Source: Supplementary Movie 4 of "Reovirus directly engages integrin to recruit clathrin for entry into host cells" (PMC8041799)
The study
The authors use single-virus force spectroscopy and confocal microscopy to study how reovirus interacts with β1 integrin and enters cells. Here, a 400 nm gold nanoparticle carrying fluorescent virus particles is held on a hollow FluidFM cantilever and pressed onto a living CHO cell expressing JAM-A, with controlled force (500 pN, then 300 pN), during confocal imaging. Cells were freshly seeded on concanavalin A-coated glass.

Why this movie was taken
It is a comparison with nanoparticles carrying intact virions. This nanoparticle carries T3SA+ ISVPs (infectious subvirion particles: partly digested virions lacking outer protein σ3). Red: Alexa 647 on the ISVPs. Green: clathrin light chain tagged with blue fluorescent protein, transiently expressed and recoloured green. Panels are unlabelled; from their colours, top left is red, top right is green, bottom right is the merge, and bottom left is empty. Frame time 2.01 s, about 10 min in total, played at about 16x; no clock or scale bar visible.

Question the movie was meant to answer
Does the clathrin signal at the plasma membrane around the ISVP-coated nanoparticle change during contact, and if so, when and how?

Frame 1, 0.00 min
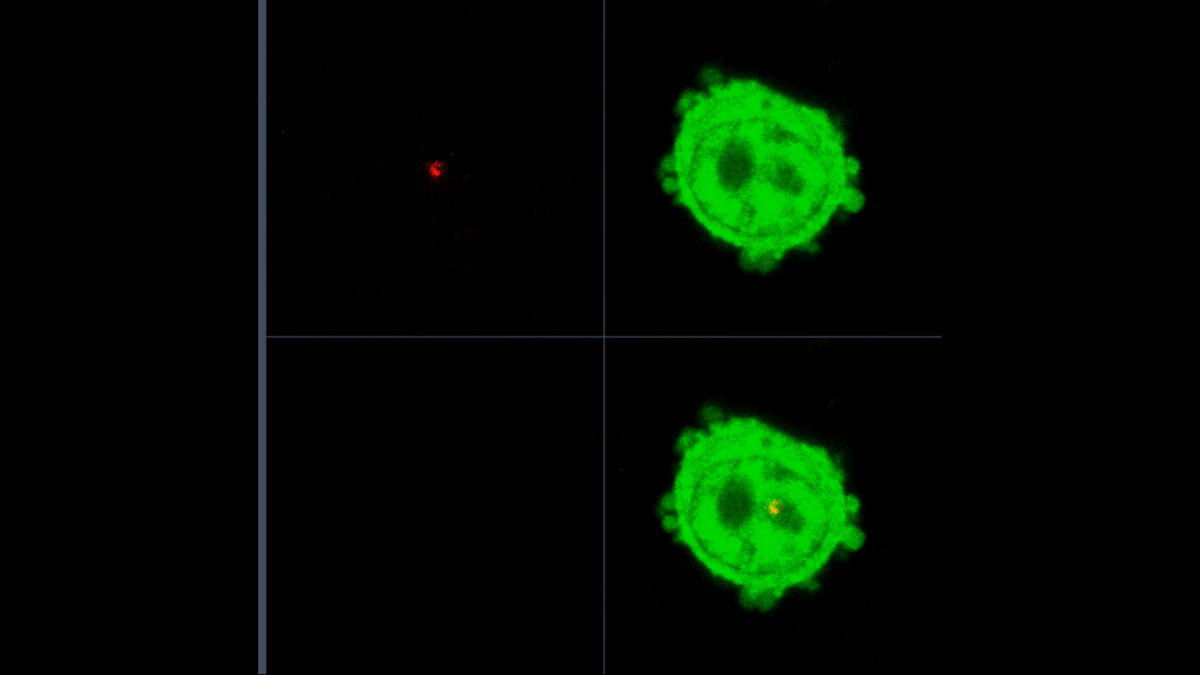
The system is the first step of reovirus entry: virus particles bind receptors on a host membrane, which may or may not respond by assembling a clathrin coat. T3SA+ particles bind sialic acid and JAM-A through σ1, and other work implicates β1 integrin in signalling uptake of virions. ISVPs have already lost σ3, exposing the membrane-penetration protein μ1, so they can bypass endosomal proteolysis and may depend less on clathrin. Clathrin normally cycles between a cytosolic pool and coated pits that typically form and pinch off within about a minute; a 400 nm bead is large for a single pit.

At the start, the CHO cell is rounded and ringed with blebs, consistent with recent seeding and weak spreading. Clathrin light chain is diffuse and very bright, with no resolved pits, suggesting a large unassembled pool that could hide modest recruitment. A thin dark ring is probably the nuclear boundary and the two dark bodies inside it nucleoli, with some excess light chain apparently inside the nucleus. The ISVPs form one compact spot over the cell's interior, as expected for a bead held on the upper surface; one plane cannot prove contact. No clathrin accumulation surrounds it yet.

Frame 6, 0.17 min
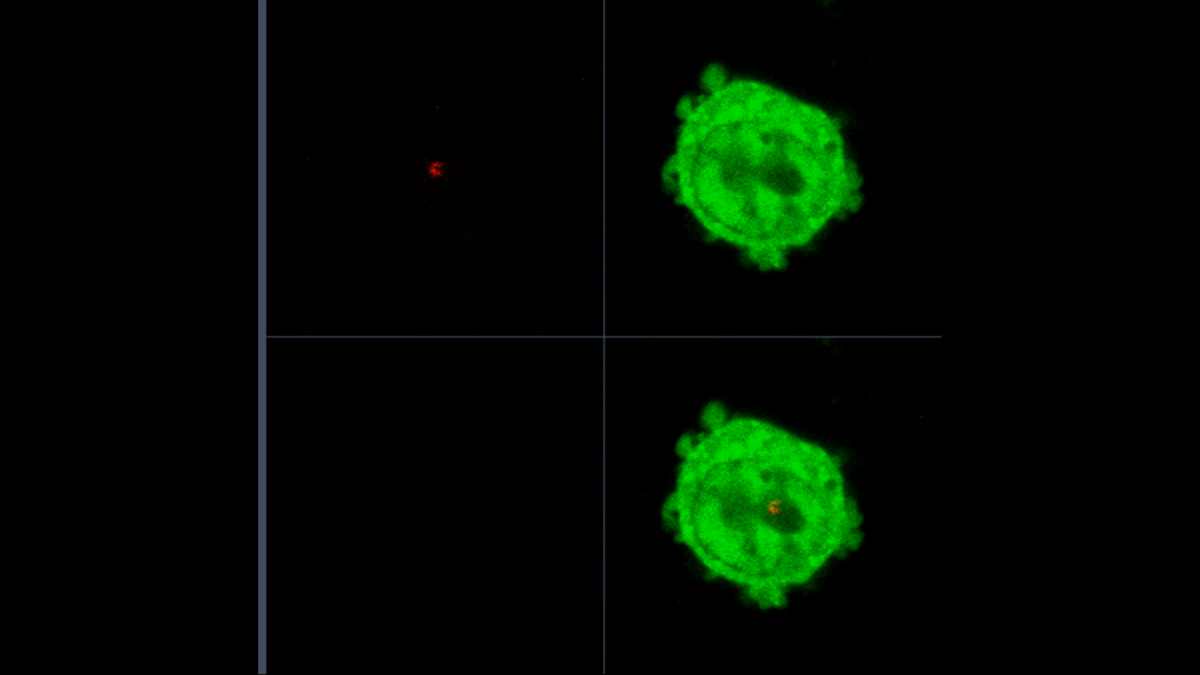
The cell's interior shifts relative to the optical section, while the ISVPs show no sign of triggering a clathrin coat. Within about four seconds one nucleolus fades and the one beside the ISVPs becomes larger and darker, too quickly for nucleoli to be remodelling. The ISVP spot stays in place but loses nearly half its signal in the same few frames, leaving a small broken ring. Bead and nucleus changing together point to a different plane being imaged, by focus drift or by vertical movement of the pressed cell, rather than to virus leaving.

The less yellow overlap at the ISVPs therefore probably reflects both their weaker signal and the clathrin-poor nucleolus now lying in the same line of view, not clathrin leaving the contact. Light-chain signal also dims by about a tenth across the cell, more consistent with bleaching or the changed plane than with a local response.

At the edge, one bleb rounds out while others change outline, showing that the cortex is still active. A small, round clathrin-free area just inside one shoulder of the cell is probably a vacuole. Ten seconds is early for a coat to mature.

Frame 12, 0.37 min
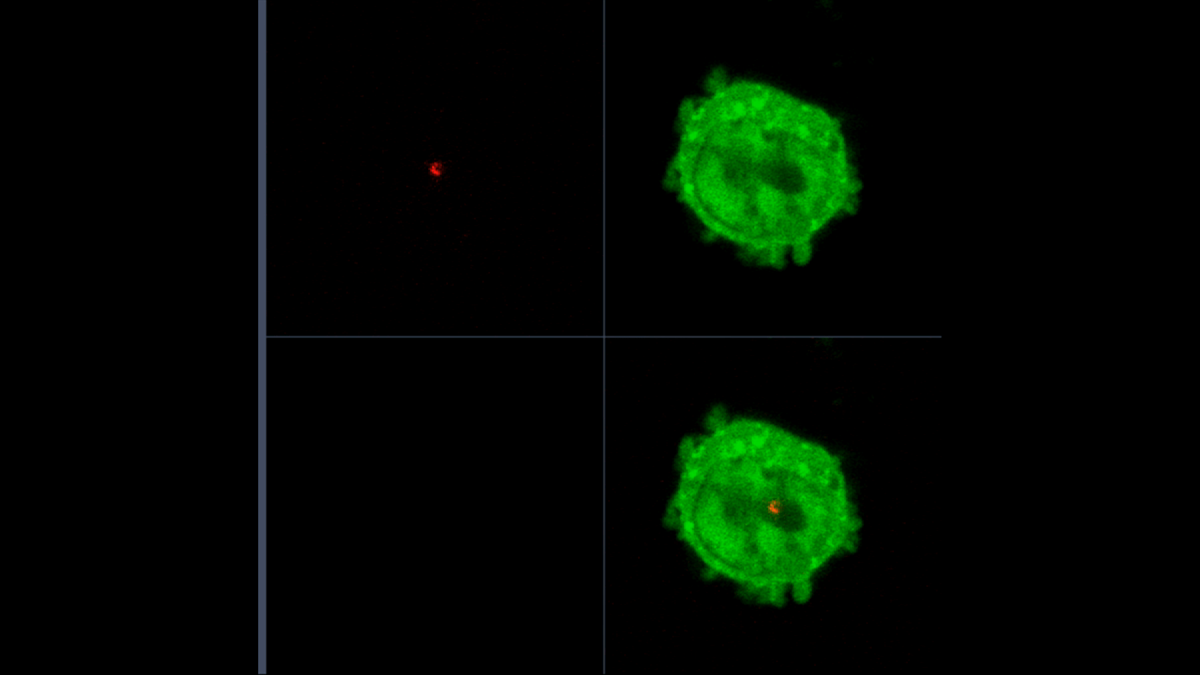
The cell's clathrin now separates into two pools, a diffuse one and discrete bright structures, but the structures lie away from the virus. As the diffuse light-chain signal fades in nucleus and cytoplasm alike, puncta and larger patches emerge in the cytoplasm on one side of the nucleus and along the cell margin. They are probably coated pits near the surface and clathrin-bearing endosomes or Golgi-associated membranes. The gradual, cell-wide fading fits bleaching that unmasks structures hidden by the near-saturated signal, so the earlier lack of resolved pits need not mean they were absent; new assembly or a focus change could contribute.

The ISVP spot stays compact beside the dark nucleolus, with no punctum or ring of clathrin around it. Its redder look in the merge follows the loss of background light chain, helped by a partial recovery of its own signal from the earlier dip.

At the margin, a new bleb pushes out within about four to six seconds while one on the opposite side shrinks, as expected when pressure lifts membrane off the cortex and actomyosin later retracts it.

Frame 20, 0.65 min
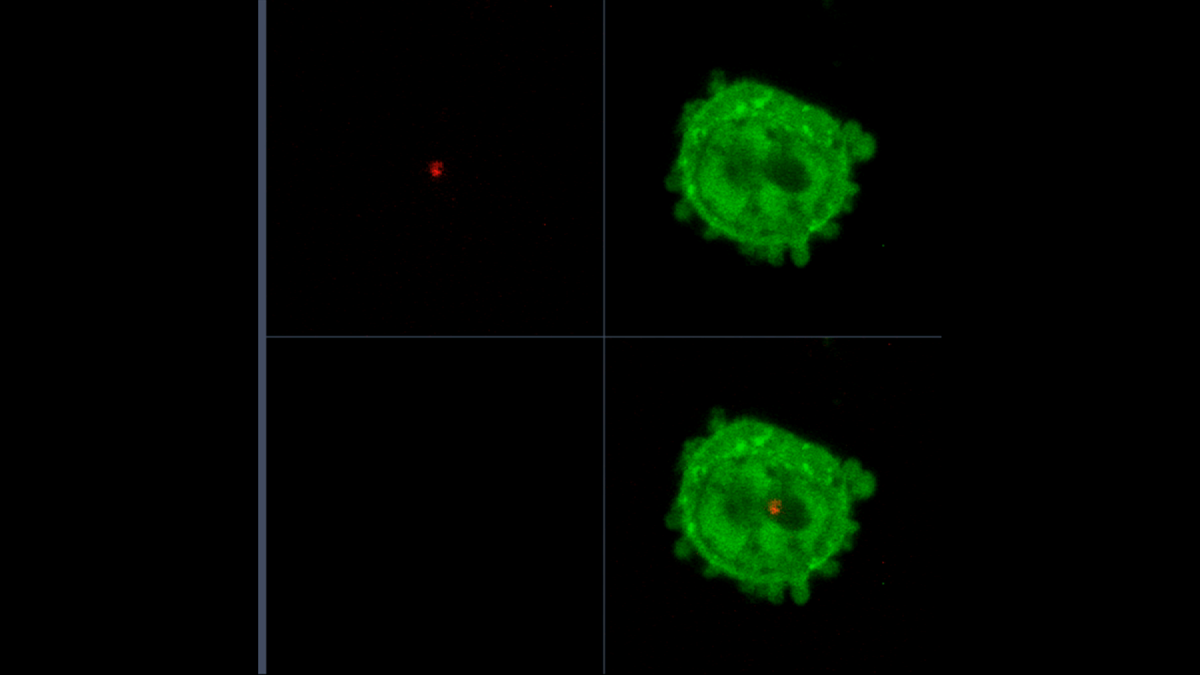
The cell puts its visible effort into blebbing, while the ISVPs still draw no clathrin coat. About 40 s in, the spot sits unmoved beside the dark nucleolus, with no punctum or ring of light chain around it. Its signal has climbed fairly steadily since the dip in the first seconds, which fits slow focus drift relative to the bead better than more virus arriving.

At the margin, a faint protrusion becomes a round bleb within about four seconds and then persists, and a second swells beside it near the end. Both form just outside the small vacuole at the cell's shoulder. Fluid pressure probably pushes cytosol through a weak patch of cortex. The diffuse light chain inside shows soluble clathrin entering, without resolved pits; the bleb's initially detached look is best explained by a neck outside the optical section.

Clathrin patches on the far side of the nucleus change shape and look more sharply separated, which fits moving endosomal or Golgi-associated membranes, helped by continued fading of the diffuse pool. Clathrin structures are therefore detectable elsewhere, although a weak coat at the bead could still be missed.

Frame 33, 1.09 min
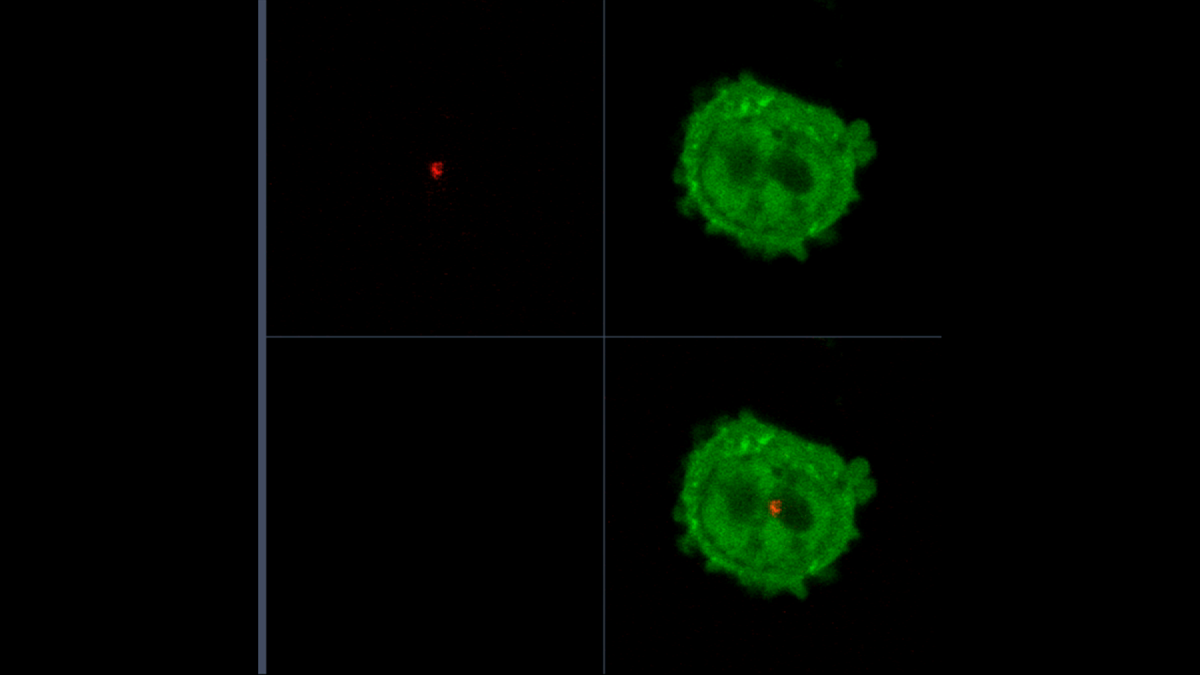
The cell is now pulling blebs back in, and after about a minute of imaging the ISVPs still have no visible clathrin coat. Most of the retraction falls between about 0.78 and 0.88 min, when a finger-like bleb shrinks to a short, tapered stub and one on the opposite margin flattens. This fits actomyosin reassembling under the bleb membrane. The paired blebs formed earlier persist, so retraction is local. The round clathrin-free area near their base stays visible throughout; it was there before the blebs, so a vacuole fits better than medium caught between folds of the surface.

The nucleolus farther from the ISVPs begins to broaden and darken again, which supports the earlier reading of nuclear movement or focus drift. Puncta, vacuole and nucleus also shift together by 2–3% of a cell width toward the paired blebs, a small slide beneath the held bead.

The diffuse light chain dims by about a sixth while patches beyond the nucleus persist, so assembled clathrin remains detectable. An ordinary coated pit could have matured in this time, but the contact start is unknown and a weak coat could be missed, so the lack of recruitment remains provisional.

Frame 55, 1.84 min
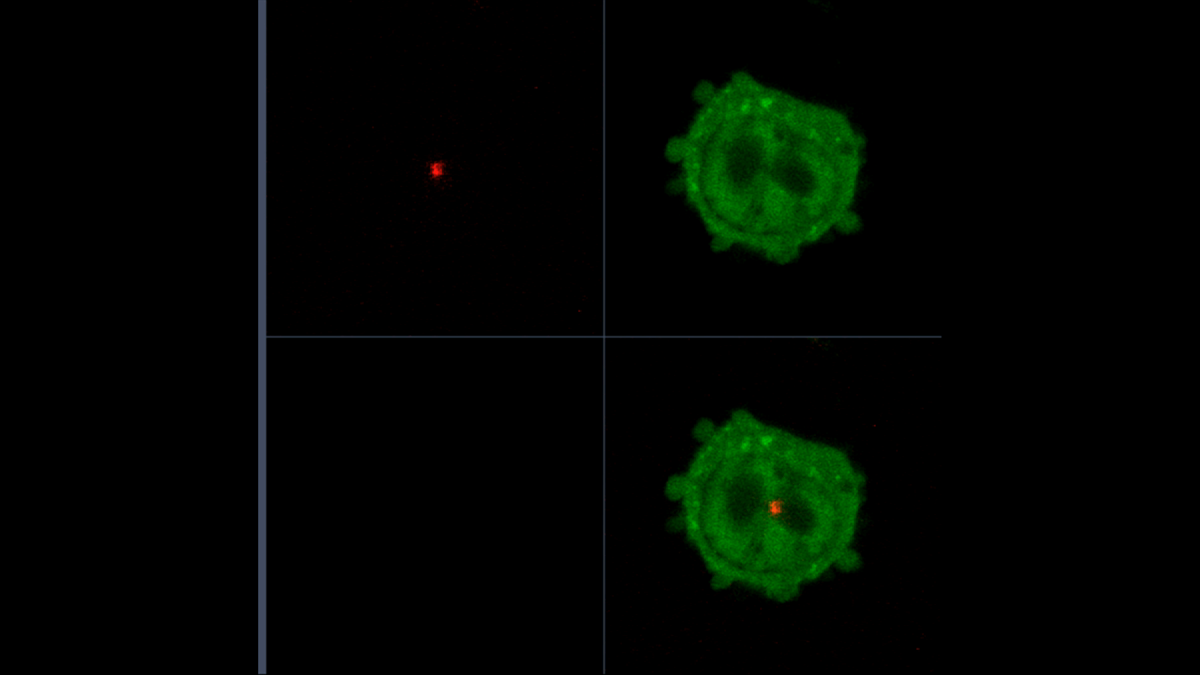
The cell is replacing one set of blebs with another, while the ISVPs still show no clathrin coat. The long-lived paired blebs sink back gradually over roughly half a minute, whereas new round blebs appear elsewhere within about 8 s: one on the opposite margin by 1.46 min, others by 1.60 and 1.70 min. This asymmetry fits fast, pressure-driven inflation followed by slower actomyosin retraction. Because these sites are far from the bead, cell-wide cortical contractility in a poorly spread cell explains them better than a response to virus.

The clathrin-free circle at the base of the paired blebs stays just as distinct as they retract. A pocket of medium between folds should change with the blebs, so this is more probably a vacuole lying just under the membrane.

The farther nucleolus darkens while the one beside the ISVPs shrinks, again suggesting nuclear tilt or focus drift. Clathrin patches beyond the nucleus become rounder and dimmer but stand out more clearly from the fading diffuse pool, whereas none forms around the ISVPs.

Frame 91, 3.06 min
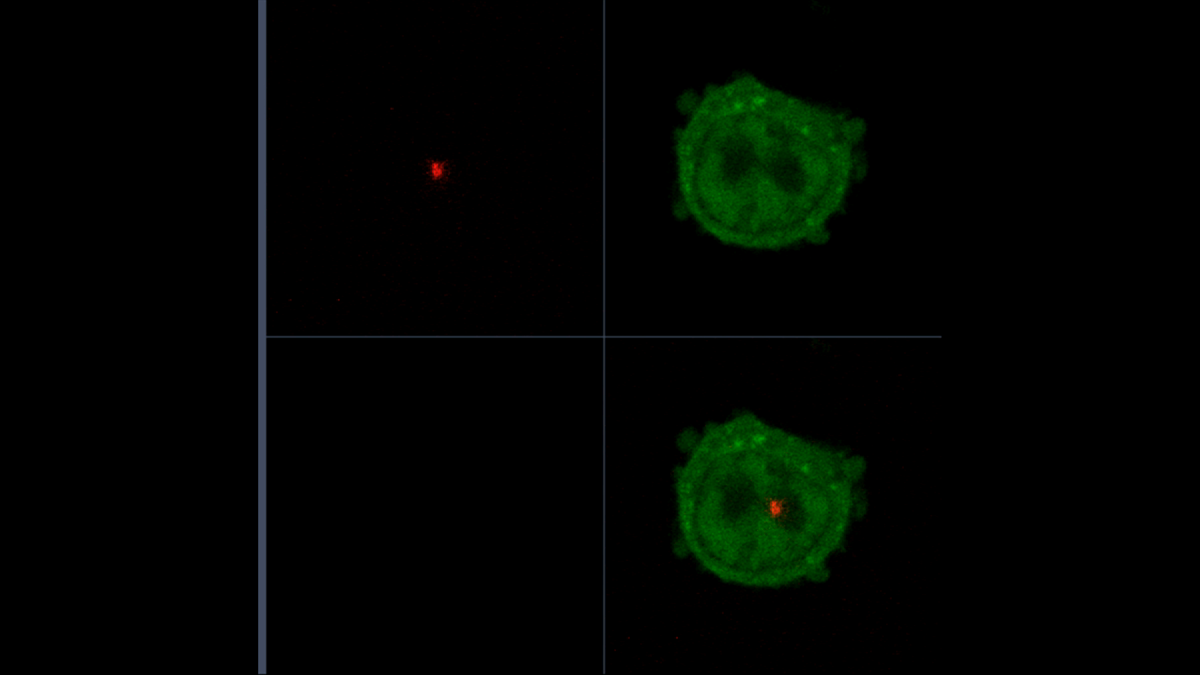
The cell keeps cycling its blebs and slides slightly beneath the held bead, while the ISVPs, now three minutes into imaging, still gather no visible clathrin coat. Nucleoli, puncta and vacuole shift back by about 3% of a cell width, undoing the slide of the first minutes, so the ISVP spot, almost fixed, comes to lie closer over the nearer nucleolus. The spot is therefore probably positioned by the cantilever rather than carried by the cell; cell-wide contraction or weak adhesion could explain a cell that rocks to and fro.

Blebs on one flank flatten by about 2.45 min, leaving a smoother margin, as new ones swell on the opposite side from 2.04 min and persist, so cortical weakness seems to move around the cell.

Diffuse light chain falls by about a quarter. The ISVP signal keeps its total but spreads into a slightly wider spot, so focus is drifting a little relative to the bead; the puncta beyond the nucleus keep their contrast, so bleaching still explains the dimming better than focus loss. With those puncta resolvable against a lower background, the absence of a coat at the bead is now somewhat more convincing, though a faint one could still be missed.

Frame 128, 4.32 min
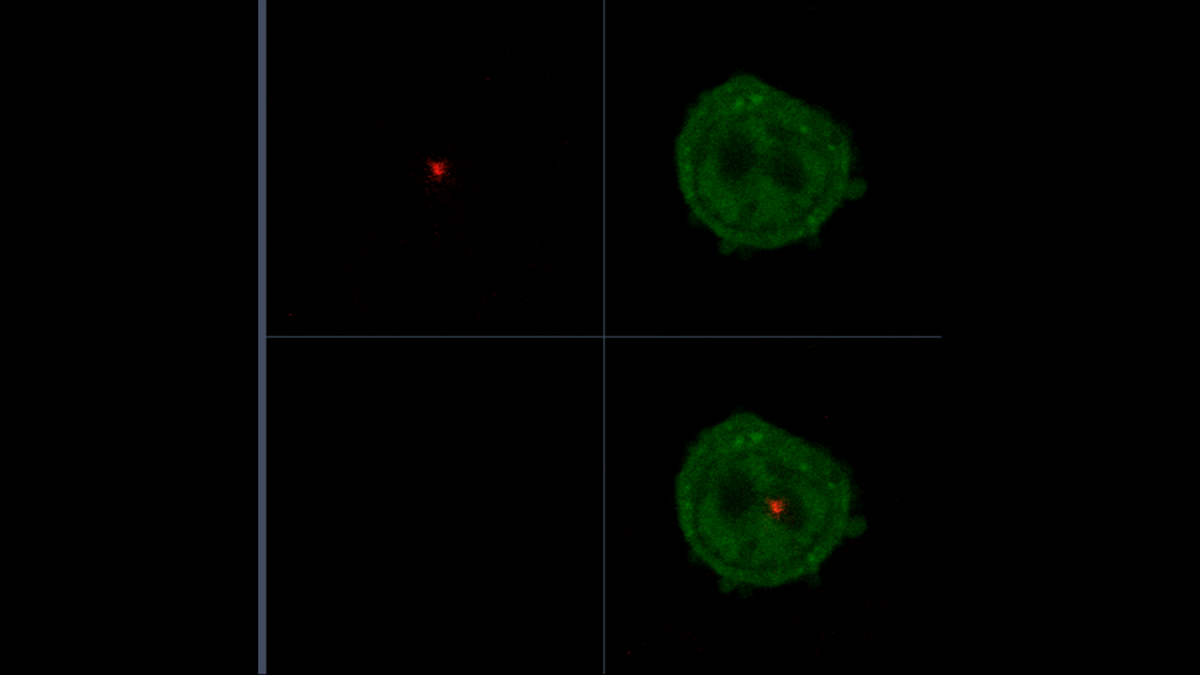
The cell is retracting more blebs than it makes, so its margin grows smoother, while the ISVPs still gather no visible clathrin. The blebs on the flank near the clathrin patches enlarge slightly until about 3.5 min, then sink back and are nearly gone by 4.1 min. Others flatten on the opposite shoulder as new ones emerge at the far margin from about 3.6 min and below the shoulder from about 3.9 min. Actomyosin is probably rebuilding under old blebs while the cortex detaches at new sites; a calmer cortex may follow, but one interval cannot show that.

The small clathrin-free circle at the shoulder outlasts this second round of blebs there, with bright clathrin puncta beside it. It has now persisted through two cycles of inflation and retraction, which favours a vacuole, perhaps a swollen endosome, over trapped medium.

Clathrin puncta beyond the nucleus hold their positions despite further bleaching, while the ISVP spot keeps spreading slowly, as expected if focus continues to drift. Imaging now spans several typical coated-pit lifetimes, making a sustained strong coat at the bead unlikely, but brief or faint recruitment could escape detection.

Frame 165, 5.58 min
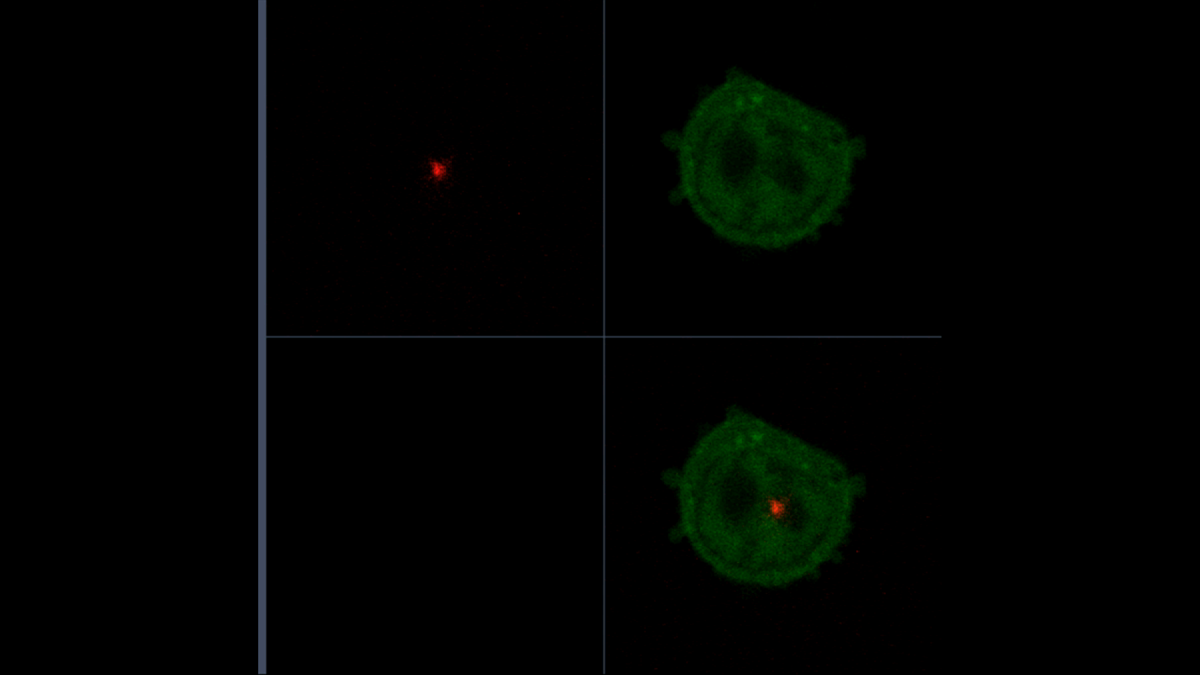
The cell starts a new round of blebbing while the ISVPs still gather no visible clathrin. A bleb emerges at the apex near the clathrin patches by 4.52 min, another on the opposite shoulder by 4.73, and one on the far flank by 4.97. Meanwhile, blebs along the opposite margin sink back, leaving it smoother, and by 5.58 min the apical and shoulder blebs are themselves shrinking. My suggestion that the cortex might be calming is therefore not supported: weak sites shift around a cortex that is probably still contractile. The flank between apex and shoulder stays bleb-poor and straightens, perhaps because actomyosin is locally intact and under tension.

The apical bleb contains diffuse light chain, but the nearby patches stay in the cell body, consistent with soluble clathrin flowing in while membrane-bound structures are left behind.

The light chain dims further, yet these patches remain detectable and the ISVP spot holds its place. The case against a sustained strong coat now extends beyond five minutes of imaging, although bleaching makes faint recruitment increasingly hard to exclude.

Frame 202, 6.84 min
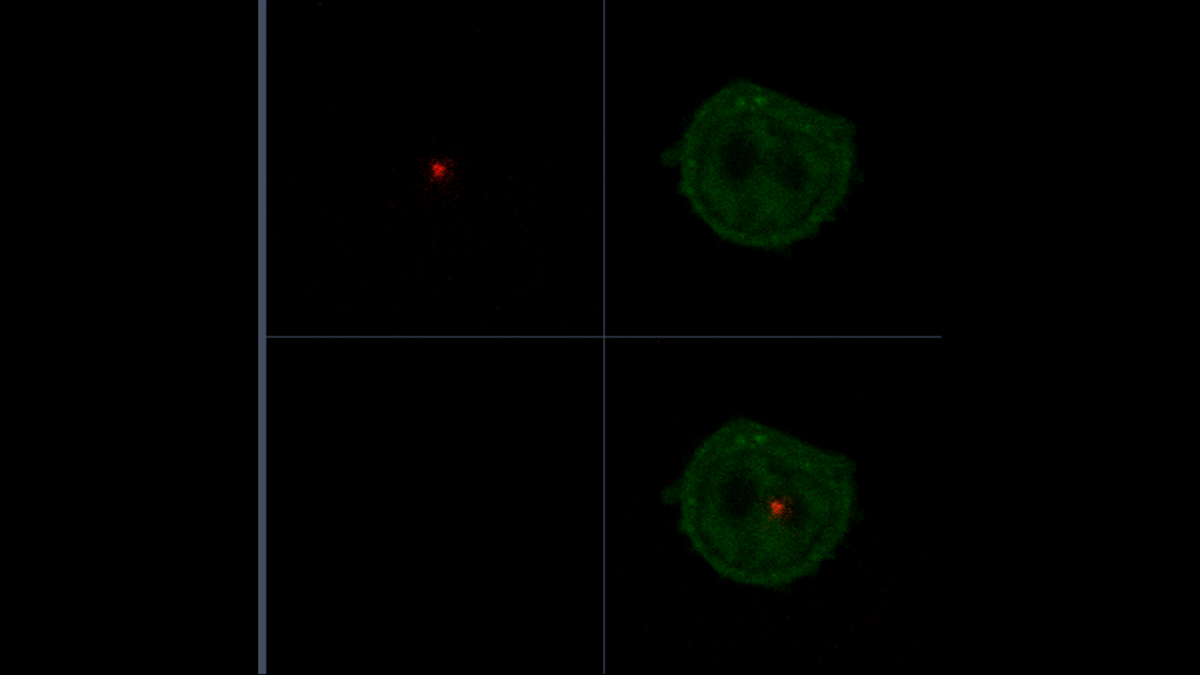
The cell mostly resorbs its blebs over this interval, and the ISVPs still gather no visible clathrin. The apical bleb merges into the margin by about 6.0 min, and the shoulder bleb and those on the far flank shrink by about 6.2. Small protrusions form and regress along the opposite margin, and a bleb swells again on the far flank by 6.63 min, close to where one had just retracted. Cortex there is probably repaired but still weak, so the site can fail again.

The bleb-free flank between apex and shoulder goes from straight to slightly concave, meeting the shoulder at a sharper corner. This supports local cortical tension, perhaps between adhesion points, though no actin or adhesion marker is shown.

The light chain keeps dimming, yet the puncta beneath the apex persist almost in place, as expected of relatively stable endosomal or Golgi-associated clathrin rather than short-lived pits. No comparable structure appears beside the stationary ISVPs, which extends the evidence against a sustained strong coat to nearly seven minutes.

